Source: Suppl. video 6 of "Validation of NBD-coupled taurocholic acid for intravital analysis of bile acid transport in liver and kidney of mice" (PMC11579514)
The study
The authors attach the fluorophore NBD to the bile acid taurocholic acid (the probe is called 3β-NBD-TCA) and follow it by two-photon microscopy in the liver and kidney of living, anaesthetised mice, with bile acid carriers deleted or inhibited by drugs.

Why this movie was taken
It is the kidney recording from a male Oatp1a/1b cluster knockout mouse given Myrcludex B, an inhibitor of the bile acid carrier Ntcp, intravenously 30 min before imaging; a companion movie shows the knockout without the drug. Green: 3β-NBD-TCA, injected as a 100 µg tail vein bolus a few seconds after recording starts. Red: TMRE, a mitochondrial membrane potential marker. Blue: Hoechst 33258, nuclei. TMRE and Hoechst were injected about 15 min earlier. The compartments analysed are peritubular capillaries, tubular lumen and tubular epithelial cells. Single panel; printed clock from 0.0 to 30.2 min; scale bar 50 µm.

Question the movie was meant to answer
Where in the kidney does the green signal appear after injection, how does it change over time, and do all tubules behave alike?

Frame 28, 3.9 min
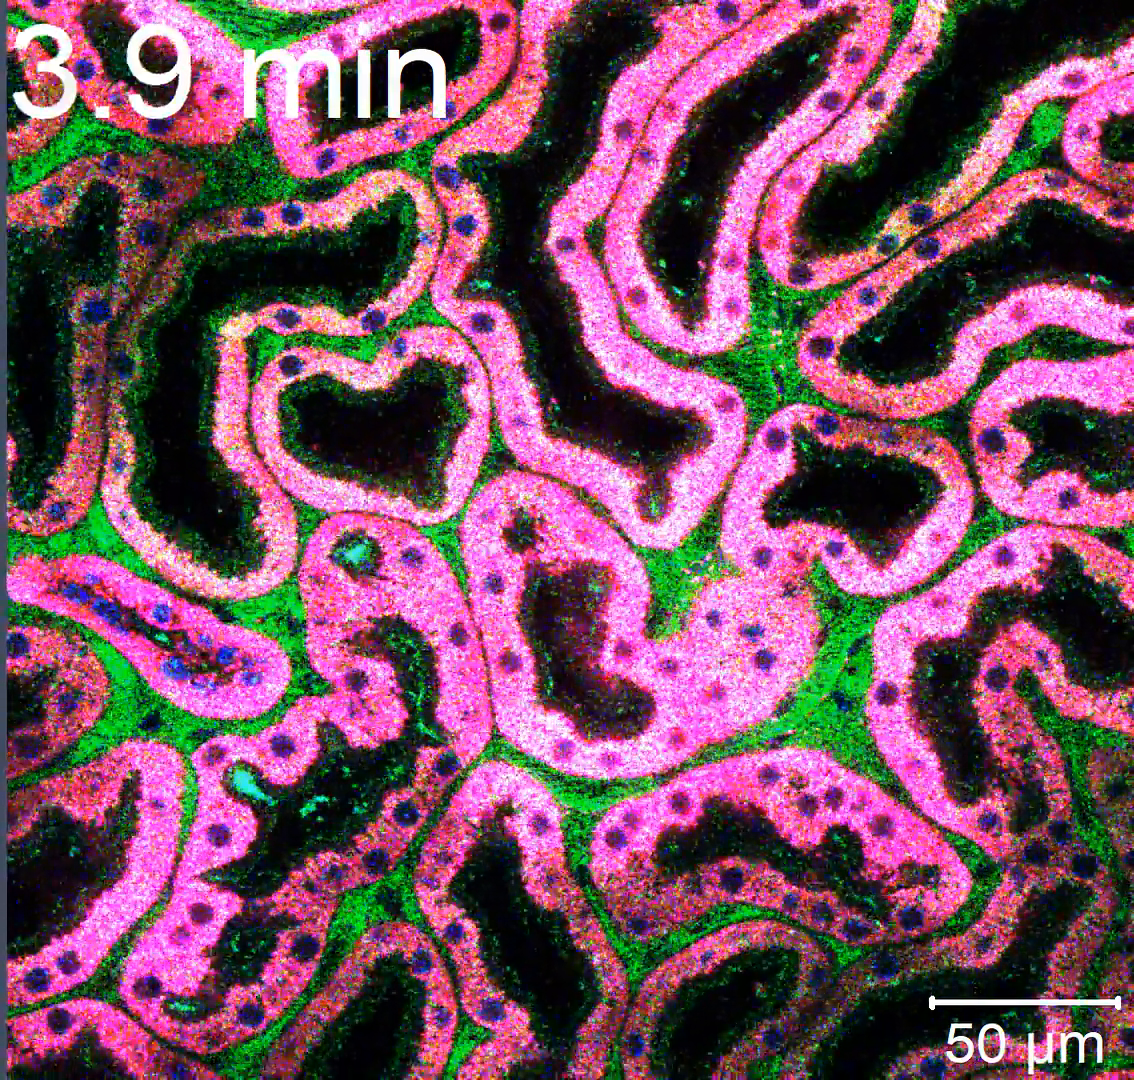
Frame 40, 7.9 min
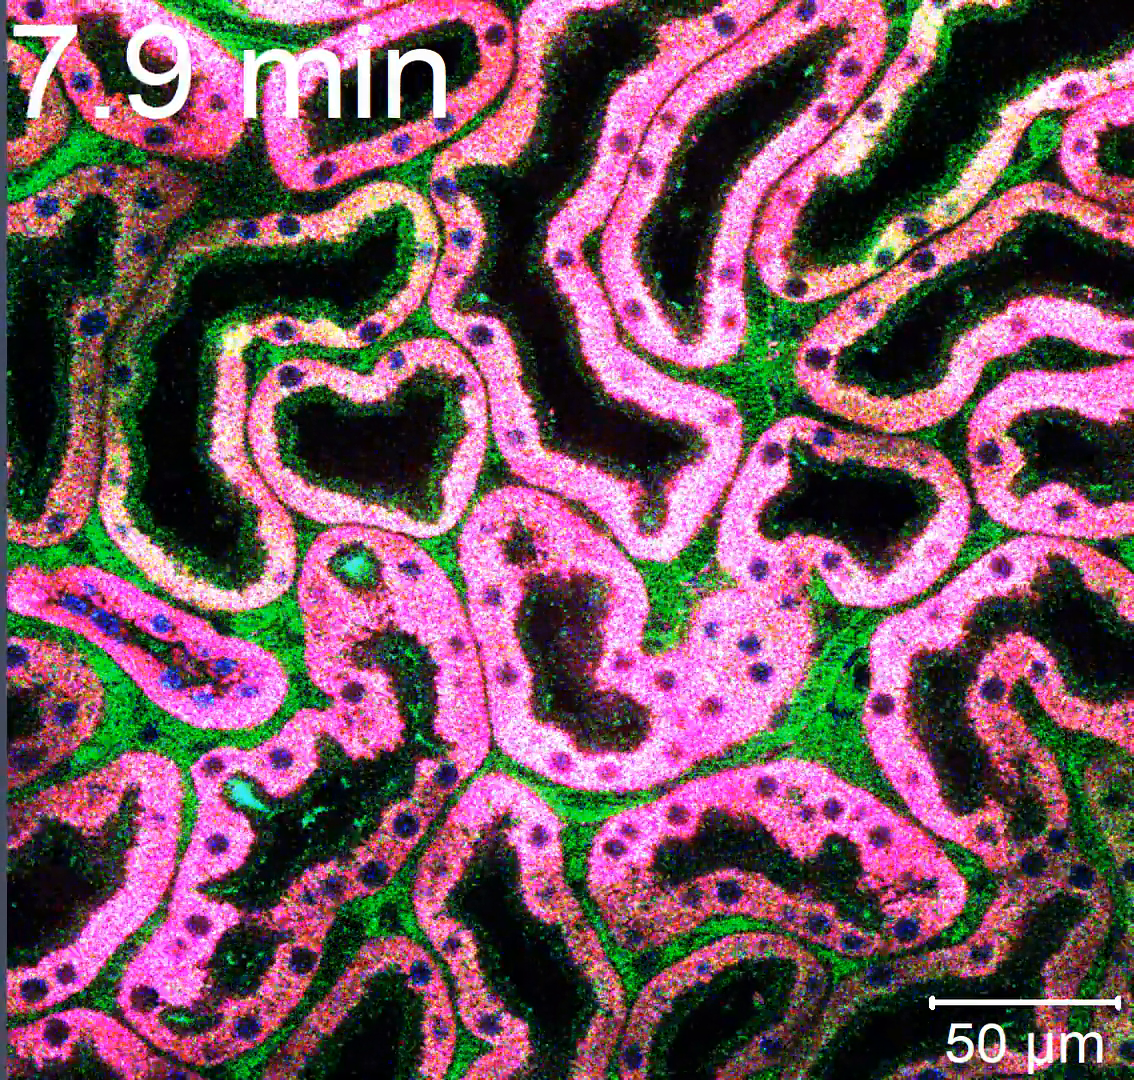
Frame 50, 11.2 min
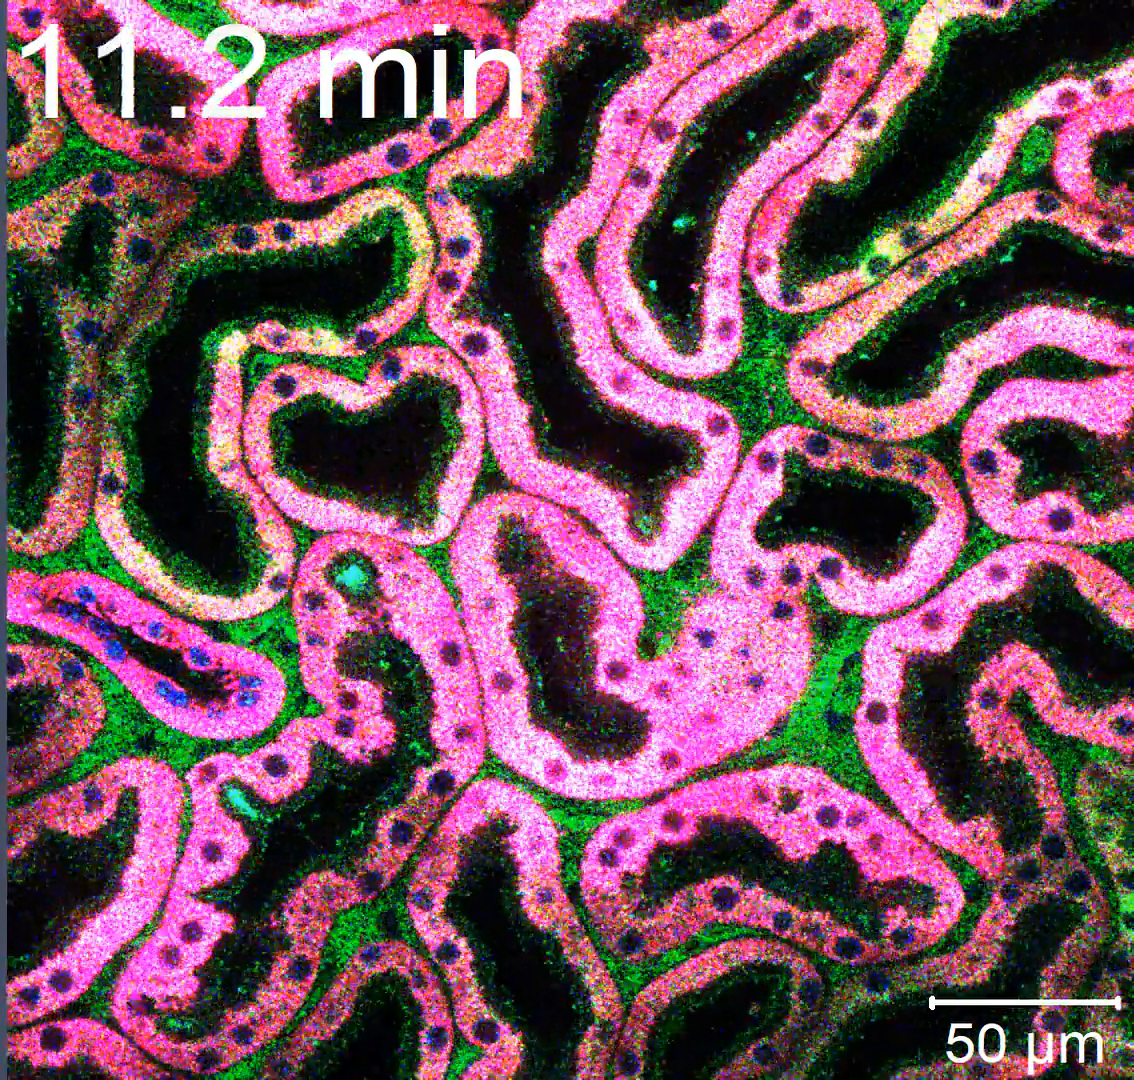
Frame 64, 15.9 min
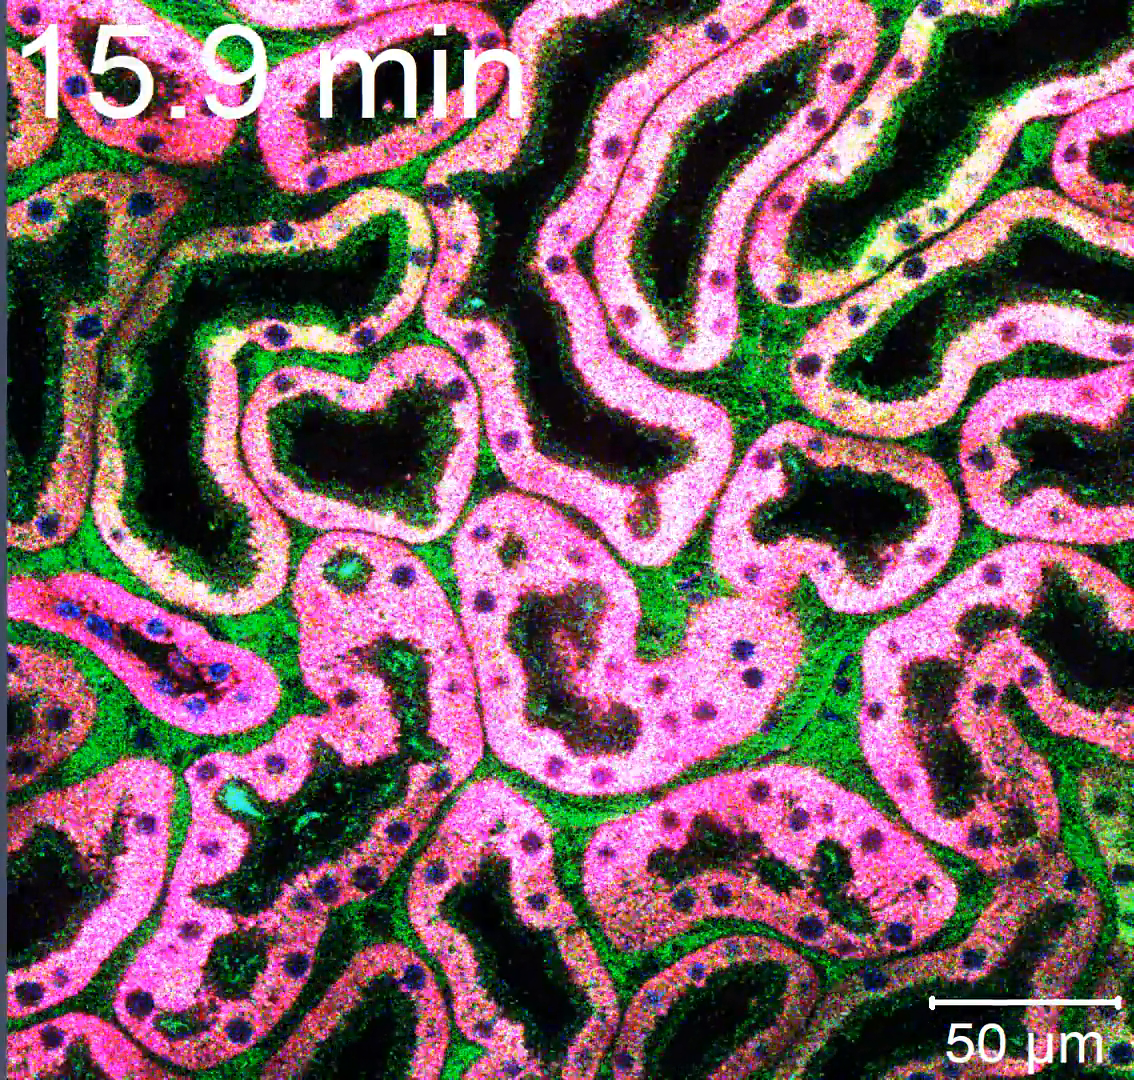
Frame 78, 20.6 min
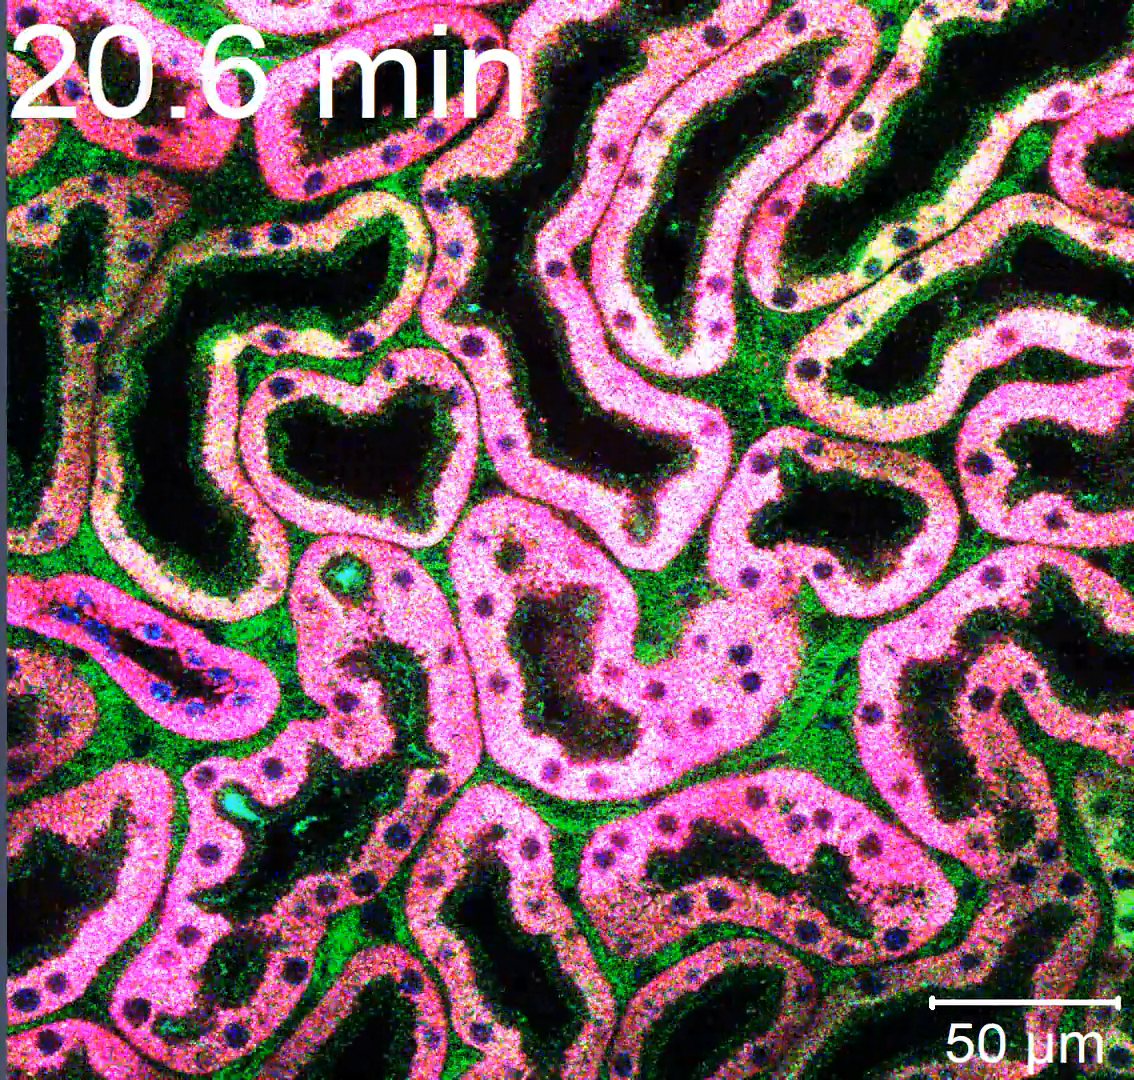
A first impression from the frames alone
Probe capture moves from tubule to tubule over minutes, and late loaders keep gaining while plasma probe falls. Frames: rims appear first in the heart-shaped and curved tubules (about 1 min). The curved wall levels off near 8 min. The edge tubule and its neighbours load later and keep brightening to about 25 min, although capillary signal declines. Knowledge: filtrate should pass along a proximal tubule much faster than this, so transit delay alone is a poor explanation. Inference: upstream segments may strip free probe until their carriers or binding sites near capacity and then let more pass, giving a slow saturation front. Alternatively, nephrons may differ in carrier density, filtration or export. A front would mean reabsorptive load recruits segments progressively.

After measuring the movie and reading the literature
Kidney tubules differ in bile-acid loading time course
After one injection of a fluorescent bile acid, 2 of 16 measured tubules in one mouse kidney movie kept filling for about half an hour while others levelled off or faded; the movie does not show whether this is slower release by those tubules or a wave of filling passing along a nephron.

The tests that would decide a saturation front cannot be run here: tubule connectivity, segment order, dose and carrier staining are all missing, and this is one movie of one mouse. What can be measured is how long each tubule keeps loading.

Two of 16 tubules, the loop and the hairpin, go on gaining bile acid probe for close to half an hour while capillary signal falls from about 100 to 54 display units. The loop climbs from 55 units at 8 min to 106 at 29 min, the hairpin from 42 to 66. The heart-shaped and curved tubules load early and then fade, as the first reader saw. The edge tubule, named as late, is early: 90% of peak at 8.6 min. Depth drift matters, since late green change follows blue change (r 0.67). After adjusting for blue and red, both late tubules still stand 27-28 units above expectation, against a residual SD of 4.7 in the other 14.

The order of excess signal, heart then curved and edge then loop then hairpin, is what a front predicts, and loop and hairpin rims are slow too. But the loop needs no delay: uptake and slow loss driven by the capillary curve fit it from the start. The hairpin is ambiguous: no delay is preferred in the simple model, about 8 min once a weak-loader term is added. Fitted loss is about 0.04/min in both, against 0.083-0.246 in the eight other tubules printed.

Walls facing each other across a lumen should receive nearly the same fluid. In 9 of 9 pairs in these two tubules they differ in late gain by 10 units or more; elsewhere the median is 4.4. In the loop, blue rises on the faster wall, so tilt can explain it and I withdraw that evidence. In the hairpin I estimate that 4 of 5 pairs still differ after adjustment. Early fading and video 7 carry little weight.

Slower loss in these two tubules is the best account, about 50% likely, but export and carrier abundance are inferred. Delivery differences, a front, re-release and residual depth drift remain open.

The source paper already plots a strong cluster rising to about 25 min as capillaries fall (Fig. 7B) and ASBT in only some proximal tubules (Fig. 8), but grouped tubules by maximum only. Delayed S1-to-S2 handling is known for proteins (PMC9522658). What remains is a difference in duration among loading tubules: a modest addition.

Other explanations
1. Saturation front along one nephron (about 13%).
For: excess over weak loaders appears in the order heart, curved and edge, loop, hairpin; slow rims; hairpin delay under one model.
Against: edge tubule is early; loop needs no delay; hairpin walls facing one lumen differ. Early tubules fade, but a saturated carrier with falling plasma or bleaching could also fade, so that is weak. The probe's mAsbt Km is 19.1 µM; free filtrate level unknown.

2. Nephrons differ in filtration or fluid delivery (about 15%).
For: cell and rim are both slow in loop and hairpin.
Against: hairpin facing-wall differences. Untested without a filtration marker.

3. Re-release by early tubules and uptake downstream (about 8%).
For: heart and curved fade while loop and hairpin gain; precedent for proteins.
Against: order unknown, no luminal transfer seen.

4. Depth drift, tilt or display scaling as main cause (about 14%).
For: drift, saturation, green-blue correlation, one-sided blue gain in the loop.
Against: both late tubules remain about 27-28 above expectation after adjustment (SD 4.7, n = 14); hairpin TMRE falls while its green rises.

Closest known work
Nearest: PMC11579514 (source, opened): same movie, two amplitude clusters with kinetics, ASBT-positive subpopulation. Left as new: among tubules with clear uptake, 2 of 16 have a markedly longer time course, not merely a higher maximum.

PMC9522658 (opened): filtered proteins are taken up in S1, a delayed S2 signal comes from released fragments, and S2 is a reserve when S1 is inhibited. Same axial idea with known segments; different cargo, and S1 was described as difficult to saturate.

PMC8347119 (opened): 2-NBDG reaches early lumen by 13 s and late lumen by 33 s. Supports the reader's transit argument; no minutes-long front in the passages read.

PMC12657750 (opened): ASBT inhibition in cholemic nephropathy; no tubule-by-tubule timing in passages read.

Search results only: PMC12169615, PMC8988037. Schuh 2018 seen only as a cited reference.

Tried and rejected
- Edge tubule as late loader: rejected.
- Delay for all late loaders: not needed by the loop; model-dependent in the hairpin.
- Loop facing-wall difference as evidence against a luminal front: withdrawn, because blue rises on the same wall.
- Smooth axial gradient along one tubule: patch maps are patchy, no clear gradient.
- Spill-corrected rims: negative in several tubules, not used.
- Video 7 as a front test: red correlation falls to about 0.6-0.7 around 2-6 min. Late change varies similarly (SD 12.0 in 19 tubules against 11.7 in 17) but correlates with blue (r 0.71), so it is not used as evidence.
- Video 5 as a negative control: peak about +5 then below start, with drift, uninformative for late spread.
- Primary 2024 bile duct ligation paper not found.

